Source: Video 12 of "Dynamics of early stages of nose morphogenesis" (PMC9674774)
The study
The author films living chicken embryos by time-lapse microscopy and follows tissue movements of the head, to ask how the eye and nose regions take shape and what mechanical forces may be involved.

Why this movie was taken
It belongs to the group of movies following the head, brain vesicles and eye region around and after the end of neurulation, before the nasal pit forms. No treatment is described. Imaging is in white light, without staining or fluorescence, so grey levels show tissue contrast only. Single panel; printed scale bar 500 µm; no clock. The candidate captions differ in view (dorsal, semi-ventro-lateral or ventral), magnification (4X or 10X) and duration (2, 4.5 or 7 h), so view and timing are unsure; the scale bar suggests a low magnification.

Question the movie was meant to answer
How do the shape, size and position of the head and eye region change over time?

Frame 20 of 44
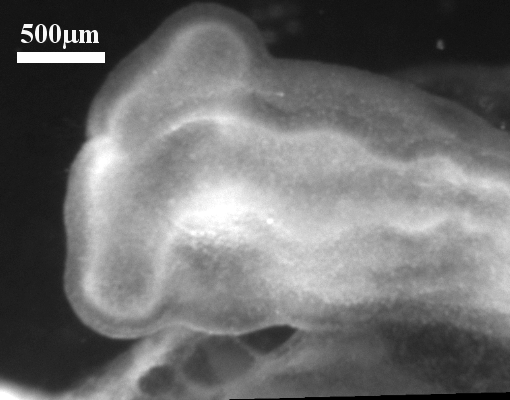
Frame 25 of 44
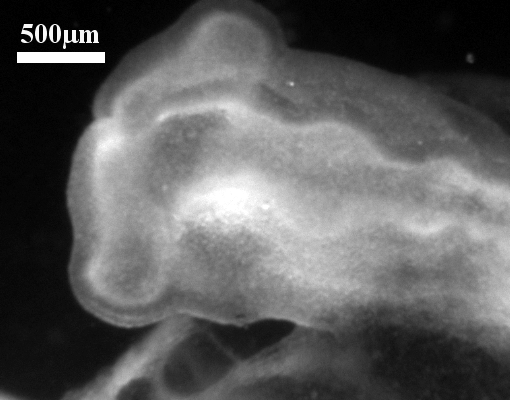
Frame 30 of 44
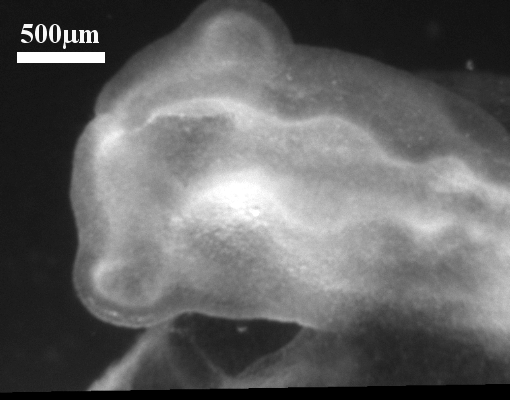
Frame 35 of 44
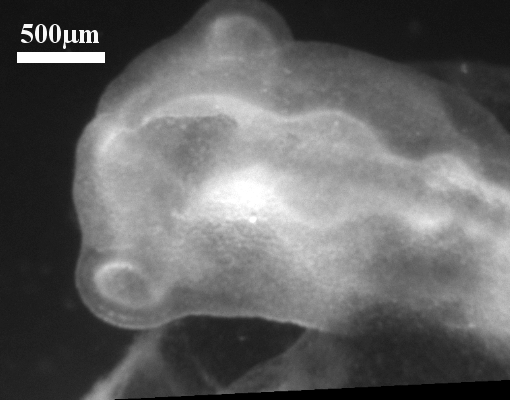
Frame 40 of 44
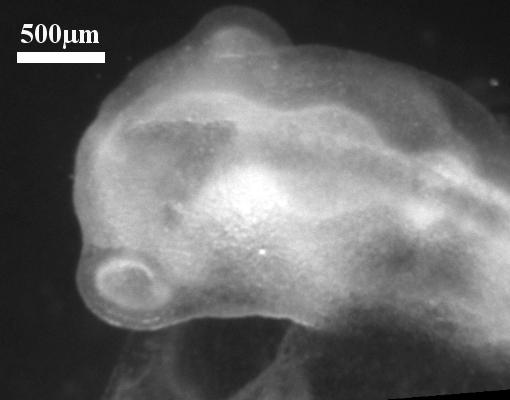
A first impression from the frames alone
Sense of the apparent head roll may be opposite to normal chick torsion. Seen: the midline notch shifts toward the exposed vesicle, the forebrain band covers that vesicle's base, and the opposite vesicle comes to look like an oval seen end-on. Together these suggest that the opposite vesicle turns toward the viewer and the exposed one away. Known: chick heads normally turn so the left side faces the yolk and the right side faces away from it. Inference: with the head pointing as shown, in an unmirrored dorsal view the exposed vesicle would be the right one and should come toward the viewer, the reverse of what is seen; an unmirrored ventral view also gives the reverse. It could be reversed torsion, a culture effect such as altered membrane load or attached strands, or simply a mirrored image. The notes invoke roll but never test its direction.

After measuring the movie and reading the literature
Chick head turns opposite way, as published
In this one movie the chick embryo's head appears to roll so that the eye at the bottom of the picture faces the viewer, which would be the reverse of the normal turn if the picture is not mirrored, but whether it is mirrored could not be tested.

The tests that would decide the matter could not be run: no record of image parity, no depth data, and no certain heart. What follows concerns one embryo.

At the start the head is seen nearly square on, with two eye vesicles and a midline notch about halfway between them. The notch then moves toward the upper vesicle, from 0.47 of head extent at frame 7 to 0.41 at frame 20. The later value, 0.36 at frame 26, overstates the shift because the upper tip has left the frame. A bright brain outline comes to cross the upper vesicle's base, and the lower vesicle ends as a closed oval. The simplest reading, an inference, is that the head rolls and the lower vesicle turns toward the viewer. Two measurements do not help: the upper lobe's visible extent does not shrink steadily, and the lower lobe's edge becomes less sharp. I put the roll at about 85%. Digital rotation, exposure steps and the four repeated last frames do not explain the oval.

Which side is this? Fig. 5D uses these frames, calls them three-quarter dorsal and places the eye placode on the lower vesicle. In a dorsal view with head left, the lower side is the embryo's left, whereas normally the right side comes up (established knowledge). Video 1, the only one of five other movies in which direction can be judged, turns in the normal way, with heart and near eye below and head right. The present movie resembles it only after a left-right flip. So the first reader's geometry holds for the image as published.

Whether the embryo really turned the wrong way cannot be told. No flip is recorded in what I read. A faint bulge lies on the upper side, but its flicker is mixed: at background in frames 8-14, above it in 21-25 and 27-39. The same test finds the Video 1 heart in one window and misses it in another. The bulge may be heart or membrane edge.

If real, handling is an ordinary candidate cause, untested: the embryo is removed and rinsed and tied by strands on its lower side. The nearest opened work shows that loads set the twist of the chick heart.

The paper shows the changed view but reads it as stalk constriction and flattening. At most, part of that shape change may be a change of viewing angle. A mirrored normal turn and a real atypical roll stay about level, so the score is low.

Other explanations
(1) Mirrored image of a normal turn, 40%. For: restores resemblance to Video 1; several cameras and programs were used. Against: no flip is stated; untested, as the bar was added afterwards. (2) Passive or handling-caused roll, 35%. For: embryo removed from egg and rinsed; strands on the lower side change during the movie; the vitelline membrane is removed in the written protocol, which describes later stages. Against: no cut, load or control; roll is smooth. (3) Reversed torsion from a laterality defect, 10%. Heart test failed to decide. A faint translucent bulge lies on the upper side in frames 1-20, where a right-sided heart would lie if unmirrored. Flicker there: 0.019 against background 0.019 (frames 8-14), 0.082 against 0.178 (2-7), but above background in 21-25 (0.071 against 0.045) and 27-39 (0.029 against 0.018); maps show lines along outlines there, not a localised beat. The test finds the heart in Video 1 frames 1-12 (0.093 against flank 0.016) but misses it in frames 40-52, so a negative is weak. The bulge could be heart or blastoderm edge. (4) No true roll: vesicle winding and flattening as the author reads it, or a wrong view, 15%. For: unsteady upper-lobe extent and falling sharpness. Against: contour crossing and closed oval.

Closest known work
Nearest opened paper: PMC4129494 (passages), chick heart twisting: outside membrane load drives the rightward twist, and cutting one vein gives leftward looping. Same: handedness set by load. Different: heart, experimental cuts, known sides. PMC6955803 (opened): spontaneous chick heart isomerism, no head turning in the passages read. PMC9674774 (opened): same frames, direction not discussed. What is left as new: at most one embryo of unknown parity whose head appears to turn the other way. Memory lead only, not found in 6 searches and not opened: Chen, Taber and colleagues, 2016, on chick brain twisting, membrane load and heart side.

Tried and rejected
Heart flicker: finds the Video 1 heart in frames 1-12, misses it in 40-52, and is mixed in the main movie. Edge sharpness as depth: not decisive, and falling in the lower lobe. Upper-lobe extent as occlusion: not steady. First notch fraction discarded: picked up a floating particle and inner rim. MOESM14 midline control failed on a box corner; no claim rests on it. A sixth movie could not be opened. My first draft said late notch fractions were overestimates; they are underestimates, and this is corrected.

